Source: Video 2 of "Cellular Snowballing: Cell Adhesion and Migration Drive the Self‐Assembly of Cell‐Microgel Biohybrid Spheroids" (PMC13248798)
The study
The authors mix adherent mammalian cells with gelatin methacryloyl (GelMA) hydrogel microparticles (microgels), film the cultures, and test how microgel size and the shape of the culture vessel affect what happens. GelMA contains RGD motifs that cell integrins can bind.

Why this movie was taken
It is the medium-microgel condition of a series using small, medium or large microgels, with total microgel surface area kept about equal. NIH/3T3 mouse fibroblasts (about 15 µm across in suspension) and medium microgels (about 76 µm) were mixed in a flat Petri dish on an untreated, poorly adhesive surface, without geometric confinement. Separate control movies show microgels alone or cells alone. Single panel, greyscale transmitted-light view, 10x objective, no fluorescent marker; cells and microgels are told apart by size. The printed clock runs from 00h00m to 71h45m. The methods give 5 min between images, but the movie seems to have roughly 15 min between distinct frames. Scale bar 200 µm.

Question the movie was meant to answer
How do the positions and arrangement of fibroblasts and medium microgels change, if at all, over about three days together on a flat surface?

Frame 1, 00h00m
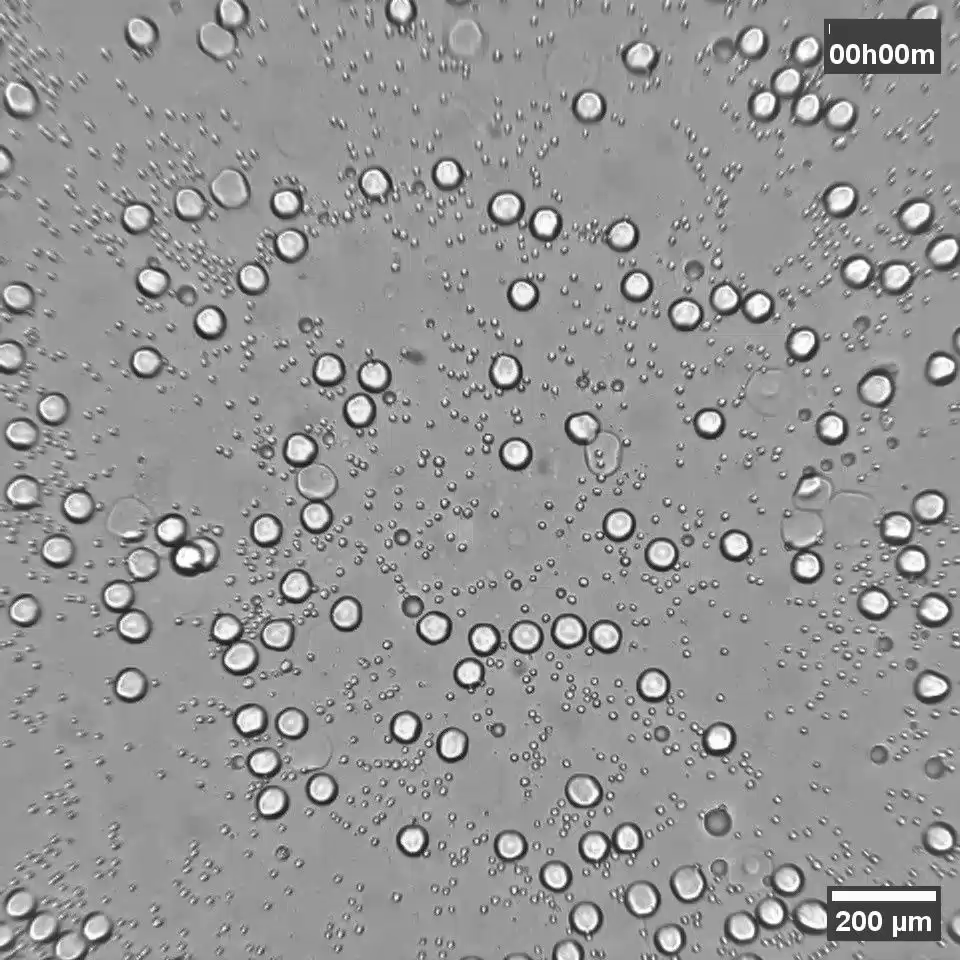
NIH/3T3 fibroblasts, normally anchorage-dependent, have just been mixed with GelMA microgels on a surface that offers them little grip. In culture generally, a fibroblast's integrins bind RGD, cluster into adhesions and connect to actin; the cell then spreads, and myosin II pulls on whatever it holds. Here the RGD-bearing microgels should be the best available footholds, along with neighbouring cells, which fibroblasts can bind through cadherins. The gels cannot move themselves, but a loose gel is light enough that cells attached to it might drag it or bridge it to another. The experiment asks whether such pulling rearranges the mixture, or whether cells and gels stay where they settled.

At time zero the fibroblasts are still in their suspension state: small, round and mostly single, with no visible protrusions. They lie scattered between the much larger microgels, and only a few touch one. Most gels stand apart. The short rows and small groups of gels have no obvious cell bridges, so they probably reflect chance settling rather than cell work. A few paler, wider or misshapen discs are probably softer or damaged gels. Nothing yet shows adhesion or traction, making this the baseline for judging later cell-driven movement.

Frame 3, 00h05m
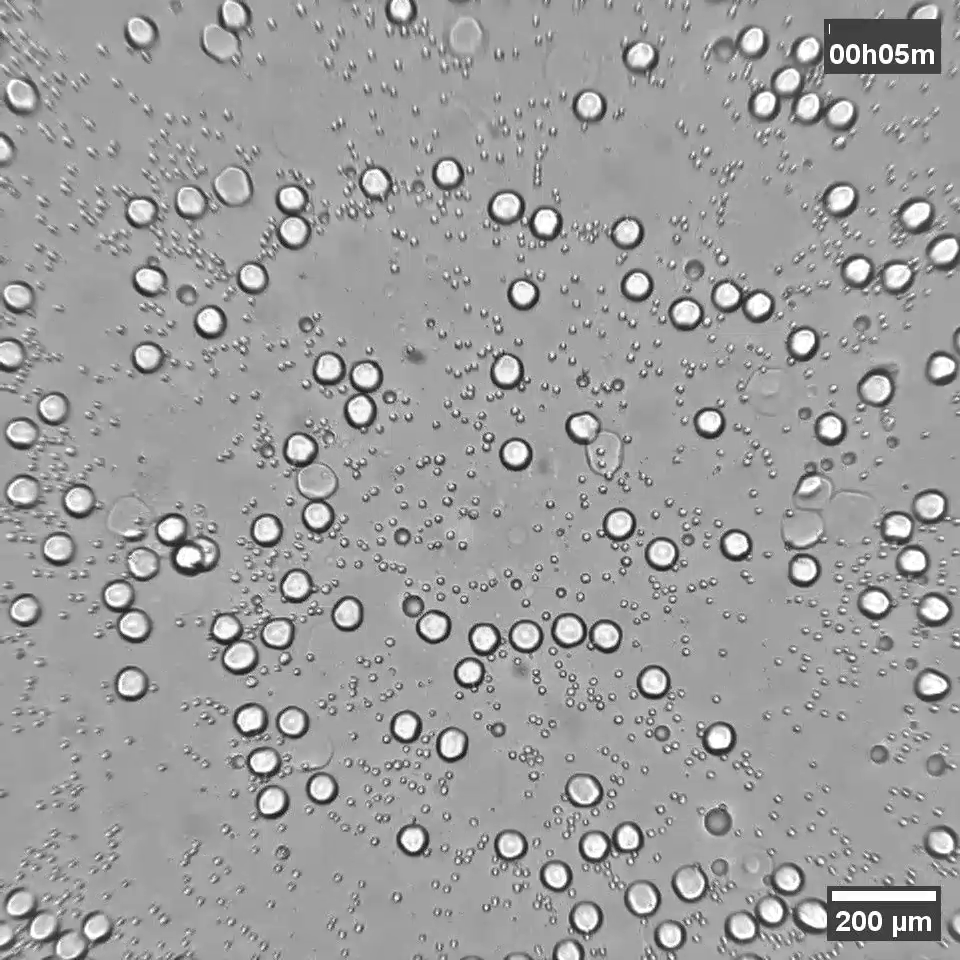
The fibroblasts are still in their rounded suspension state, with no protrusions or bridges between gels, so the mixture has barely begun to organise. Integrins can probably engage RGD on the gels within minutes, but in fibroblasts generally, spreading and strong myosin-driven traction take longer.

A few microgels have nonetheless moved, showing that they rest loosely on the surface. Two neighbours in the upper left, separate at the start, now touch: both shifted the same way, but the lower one travelled farther, about 25 µm. A nearby gel drifted in a similar direction, while another, nearer the centre, moved about 15 µm toward an adjacent gel. Most others stayed nearly put.

The cause is open. The loose cells packed against the two upper-left gels shifted with them, while most gels and cells elsewhere held still, so only a very local flow, settling or rolling could be responsible, not a general current. In the matching cell-free control no gel moves in the first ten minutes, so weak early tugging by touching cells is also possible. These contacts are not yet evidence of cell-driven assembly, but they show that the gels are free enough for later traction to move them.

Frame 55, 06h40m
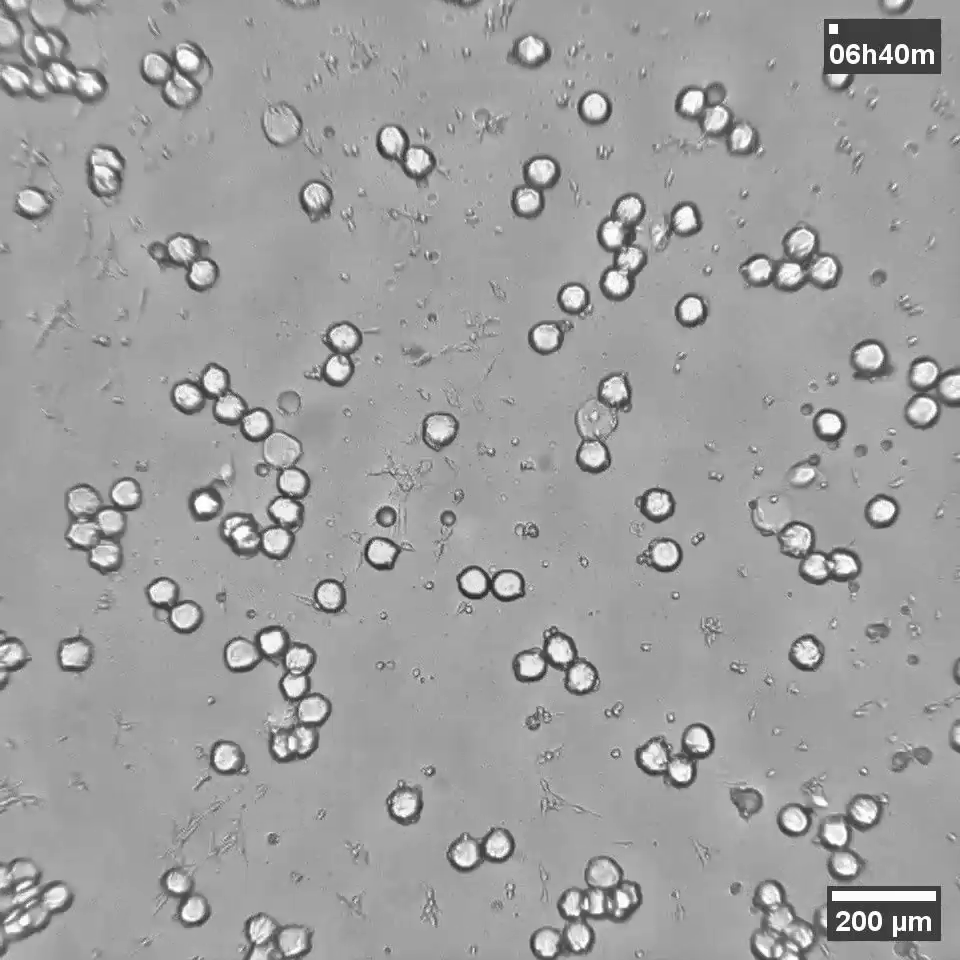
The fibroblasts have left their suspension state and are now gathering the microgels, probably by adhering and pulling. Through the first two hours most cells stayed round. By about 3h20m, many between the gels had elongated or clumped, while others appeared as bumps on gels whose outlines became rougher and more angular, as expected if cells spread over the RGD-bearing surface. Far fewer loose round cells remain: some have joined gels or other cells, and others have flattened onto the dish, so its surface is not wholly non-adhesive, perhaps because of adsorbed protein.

Gels meanwhile joined into pairs, clusters and chains, including a curved chain left of centre that kept bending and gaining members after 4h30m. A few now overlap, suggesting that cells pull them onto one another. The original row below centre broke apart, supporting chance settling. Scarcely any gel is still where it settled, whereas gels of this size without cells stay within a few micrometres of their starting places over the same hours. The cells therefore probably cause most of this movement, by crawling with gels attached and by myosin II traction, as well as holding the new contacts.

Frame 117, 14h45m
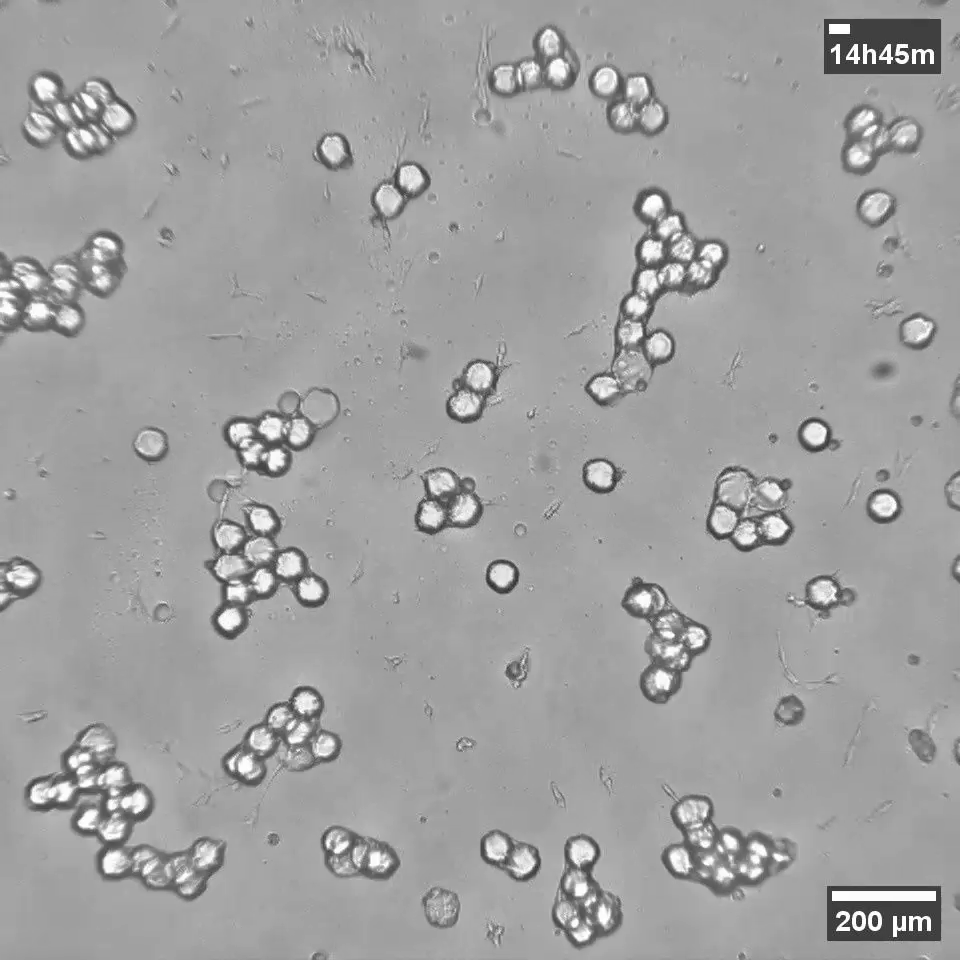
The fibroblasts are building the early pairs and chains into larger aggregates, probably by spreading across neighbouring gels and contracting. Right of centre, a chain joins the group around a pale gel by 9h25m, spreads into a branched fan by about 10h10m, closes into a narrow compact body from about 11h20m to 12h10m, then opens again into a branched cluster with a narrow neck by about 13h40m. Below it, a short row curls into a ring by 12h10m, with cell material apparently spanning its gap.

These bonds are still being remodelled: on the left, two groups unite around 10h40m but have separated again by 12h10m, so assembly is not a one-way tightening, although rolling may account for part of the right-hand chain's changes. Contact alone does not secure gels either, as a smooth pair near the centre, with few visible cells, comes apart by about 7h00m.

Fewer loose fibroblasts remain on the dish, consistent with recruitment onto gels, though some may have detached or left the field. A large aggregate enters at lower left within about 80 minutes, probably too fast for crawling alone. Gels without cells do not drift in the matching control, so the aggregate may have rolled or sprung forward when a cell tether let go; flow acting on a larger, loosened mass cannot be excluded.

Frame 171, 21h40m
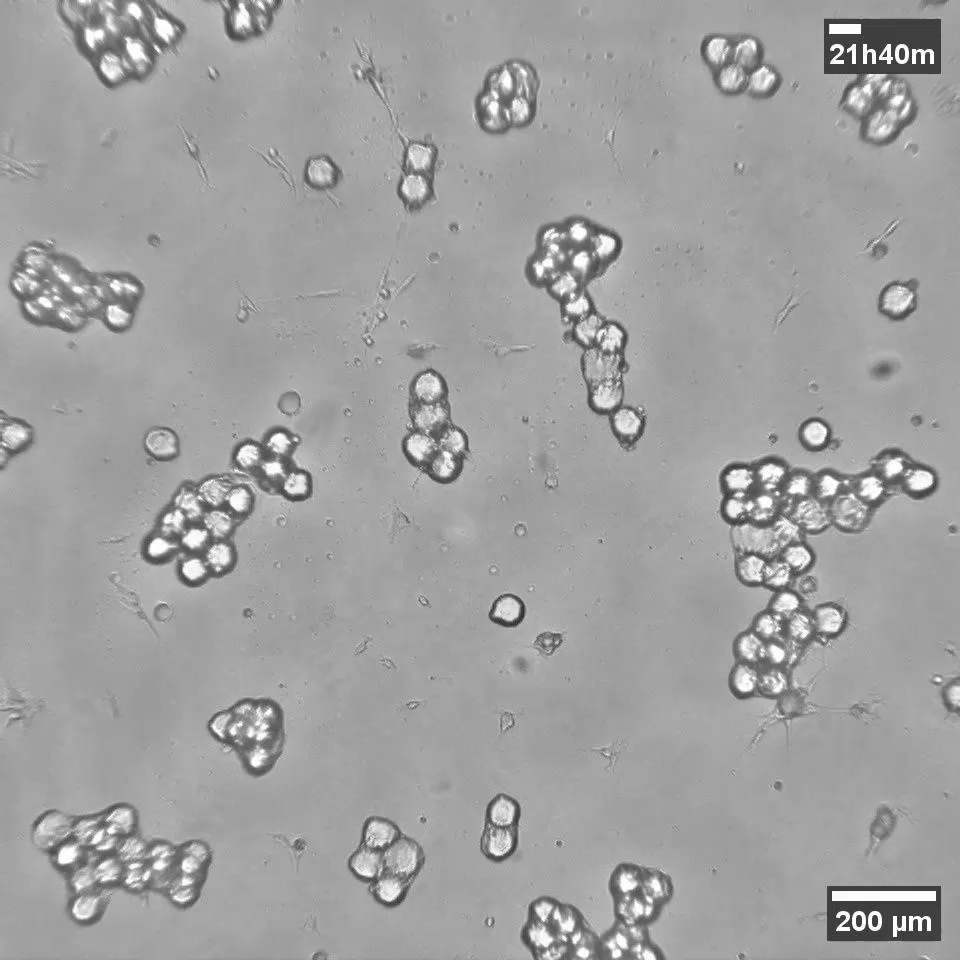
The fibroblasts are now tightening aggregates as well as joining them, probably because cells spanning several gels contract and pull outlying members inward. At lower left, the large aggregate's tail folds against its body by 19h20m. Its neighbour touches it from about 17h15m to 18h15m, separates by 19h20m, then rounds into a compact mass by 21h40m with gel outlines partly lost. That brief contact probably lacked enough cell bridges to resist opposing pulls, whereas cells within each group held.

Other contacts persist: near the centre, a pair and a triplet form one chain by 20h25m. On the right, an aggregate enters by 18h15m, and by about 20h55m it has linked with the ring and the cluster below it; those contacts still hold at 21h40m, so cell adhesion has probably secured them. What carried it in is unclear: cells crawling or recoiling beneath it may have, since gels without cells do not drift in the matching control.

Some fibroblasts remain on the dish, elongated or branched. One clump extends radiating processes beside the right-hand cluster, and a long process reaches the upper pair, so dish-attached cells may also tether or tug gels.

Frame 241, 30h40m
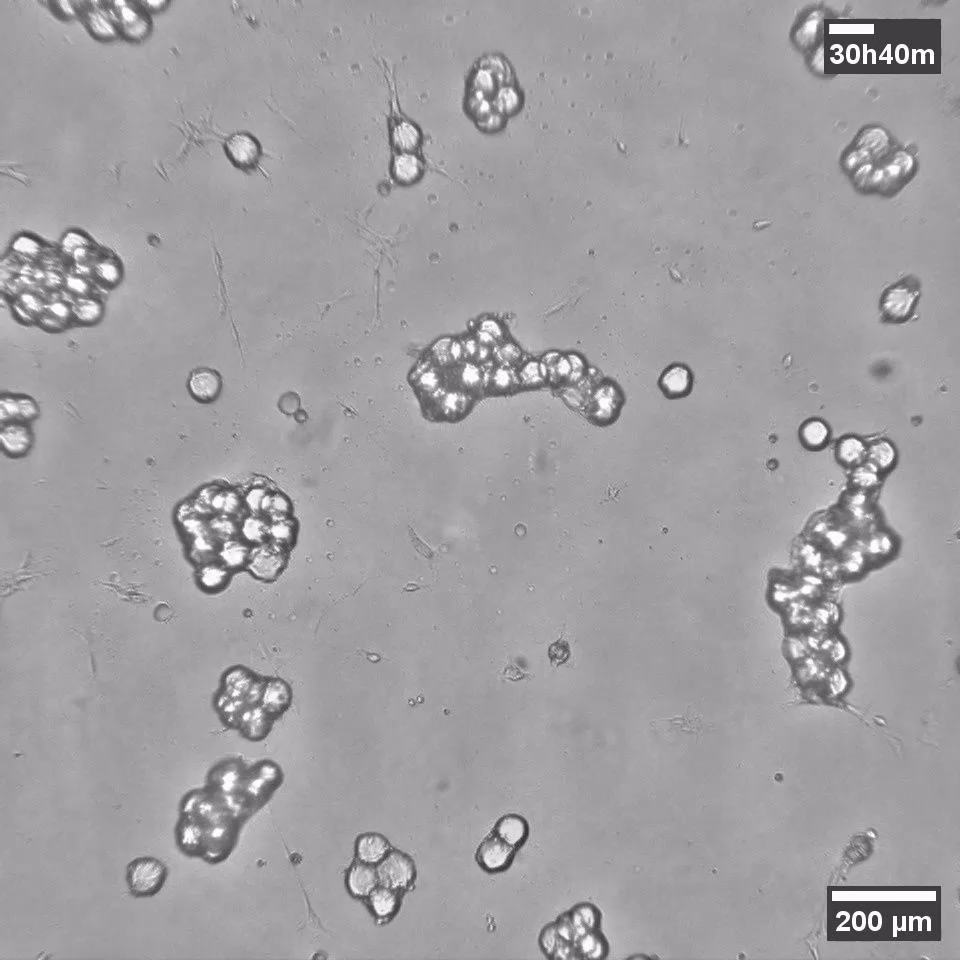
The fibroblasts are now fusing neighbouring aggregates and compacting them, probably by forming bridges across each junction and then contracting. Near the centre, the long aggregate swings sideways by 24h40m, meets the small gel cluster at about 26h00m and merges with it by 27h35m, after which its tail shortens. The left-hand groups separate visibly by 26h05m, but thin cell strands still span the gap until about 27h30m; the groups then close up and become one dense mass by 29h00m. The bridge therefore probably never failed completely and helped draw them back. The right-hand aggregate folds in its side arm and closes its gaps.

Dish-attached cells probably tug gels too. At upper left, a single gel held by processes on opposite sides shifts about 130 µm along those on one side, some 80 µm of it in a single step at about 28h20m as the processes on the other side let go. That looks like a tug-of-war ended when one grip releases. Another single gel travels roughly 550 µm in fits and starts, passing the central tail without being captured, while a smooth gel near the right-hand aggregate barely moves. Uniform drift cannot explain that contrast; cells attached to the moving gel, or differing grip on the dish, probably do.

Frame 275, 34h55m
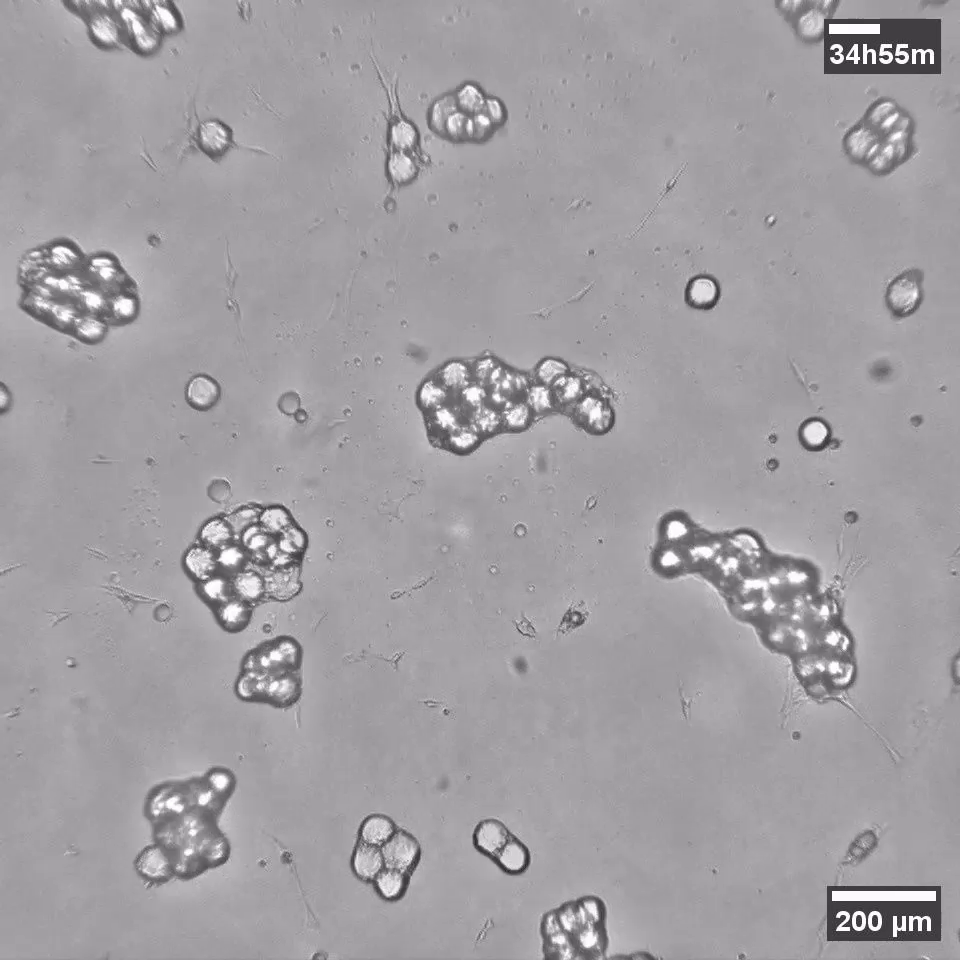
Dish-attached fibroblasts are probably anchoring the right-hand aggregate at one end while the rest stays free to move. Its upper arm swings about 400 µm, mostly between 32h00m and 33h35m, and the body pivots around a lower end that stays beside long processes reaching the dish. The middle kink straightens and the body broadens, consistent with cells contracting across several gels, although flow could have pushed the loose end.

The swinging arm passes over the smooth single gel, hiding it at about 32h20m to 32h30m, touches it from the other side by 32h40m and then moves off, leaving the gel where it was. Even being swept over does not dislodge or capture it, so the gel probably grips the dish firmly, and it may also lack cell bridges. At lower left, by contrast, the aggregate turns and shifts onto a nearly stationary rough-edged gel, touching it around 34h10m and still holding it at 34h55m.

The central aggregate tightens only slightly. The bottom pair and four-gel group turn but keep distinct gel outlines, perhaps because they carry fewer cells.

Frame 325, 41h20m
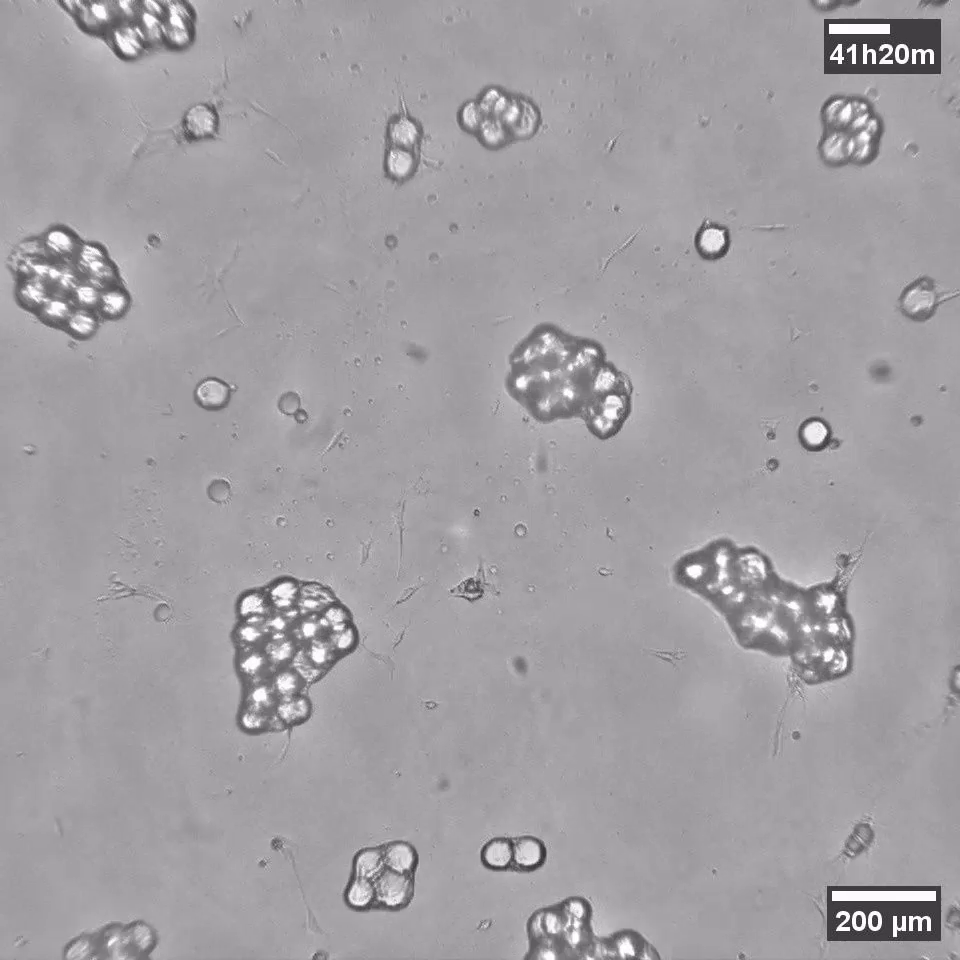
The fibroblasts are still joining and compacting aggregates, but contraction now stands out as a process with fast and slow phases. The central aggregate folds its tail against its body between 37h05m and 38h10m, then tightens slowly, ending about a third shorter than at 34h55m, from roughly 400 to 265 µm. Sudden turning or slip on the dish may have helped the fold, but the later compaction without new gels points to sustained, probably myosin-driven, traction. The right-hand aggregate also shortens, by roughly a fifth, while cell processes still hold its lower end to the dish, and its two end gels draw into one tip after 39h05m.

On the left, the dense mass meets the small cluster by about 37h05m, and they form one tapered body by 40h25m. The lower-left aggregate folds its newly captured gel inward by 38h10m, then shifts partly out of view with no gel left behind, so that bond probably held.

The smooth single gel and the bottom pair remain unincorporated.

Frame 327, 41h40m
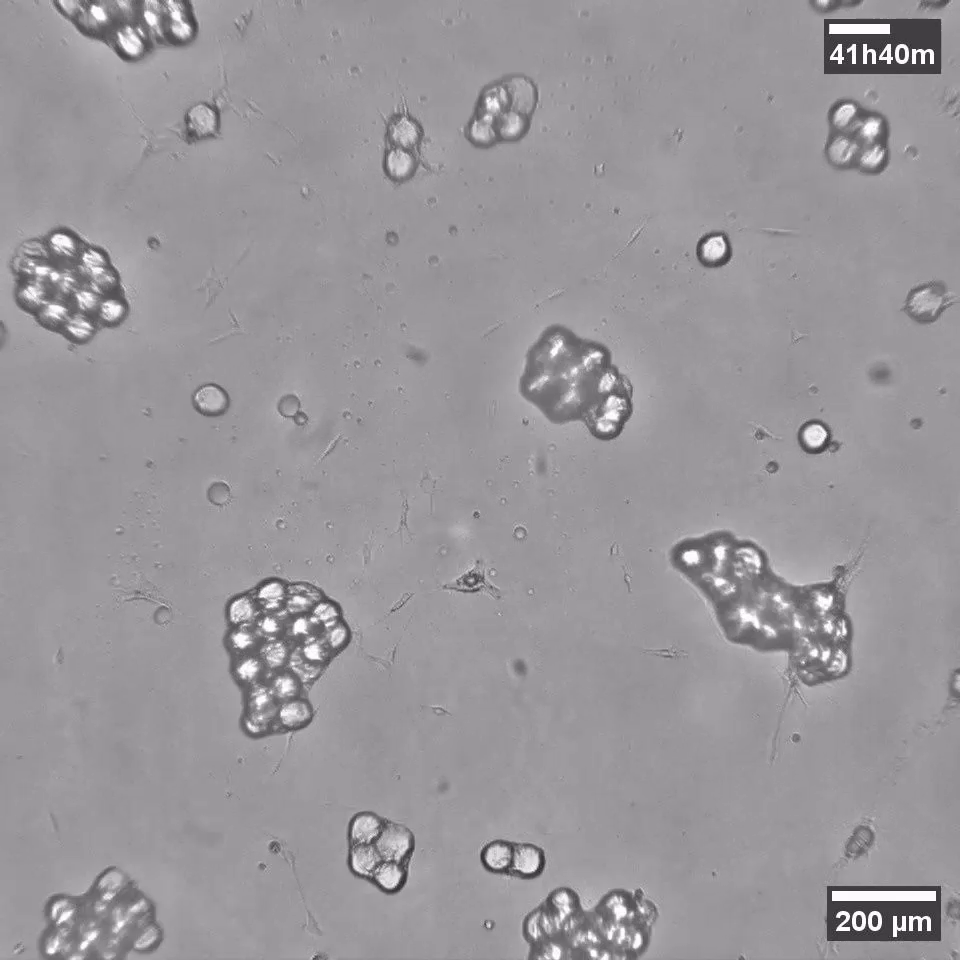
The fibroblasts are holding their aggregates together while several groups turn or shift as units; over these 20 minutes no aggregates join or break apart. The four-gel group near the bottom rotates in both halves of the interval and ends roughly 45 µm away, yet its gels stay in contact, so cell bridges probably resist the turning. Two small upper clusters also reorient between 41h30m and 41h40m. Fewer gels are then distinguishable in them, more likely because the clusters rolled than because they lost gels.

The lower-left aggregate moves back into view by roughly 100 µm, mostly in the last ten minutes. Such a jump fits the sudden release of a tether, or rolling, better than steady crawling; gels without cells do not drift in the matching control, though flow could still act on a large loosened mass. The right-hand aggregate and the upper pair, both with processes reaching the dish, barely move, supporting anchorage. The bottom pair also stays near its place without obvious tethers, so gel grip must matter too.

The central aggregate looks slightly narrower, but tilting could explain this as well as contraction.

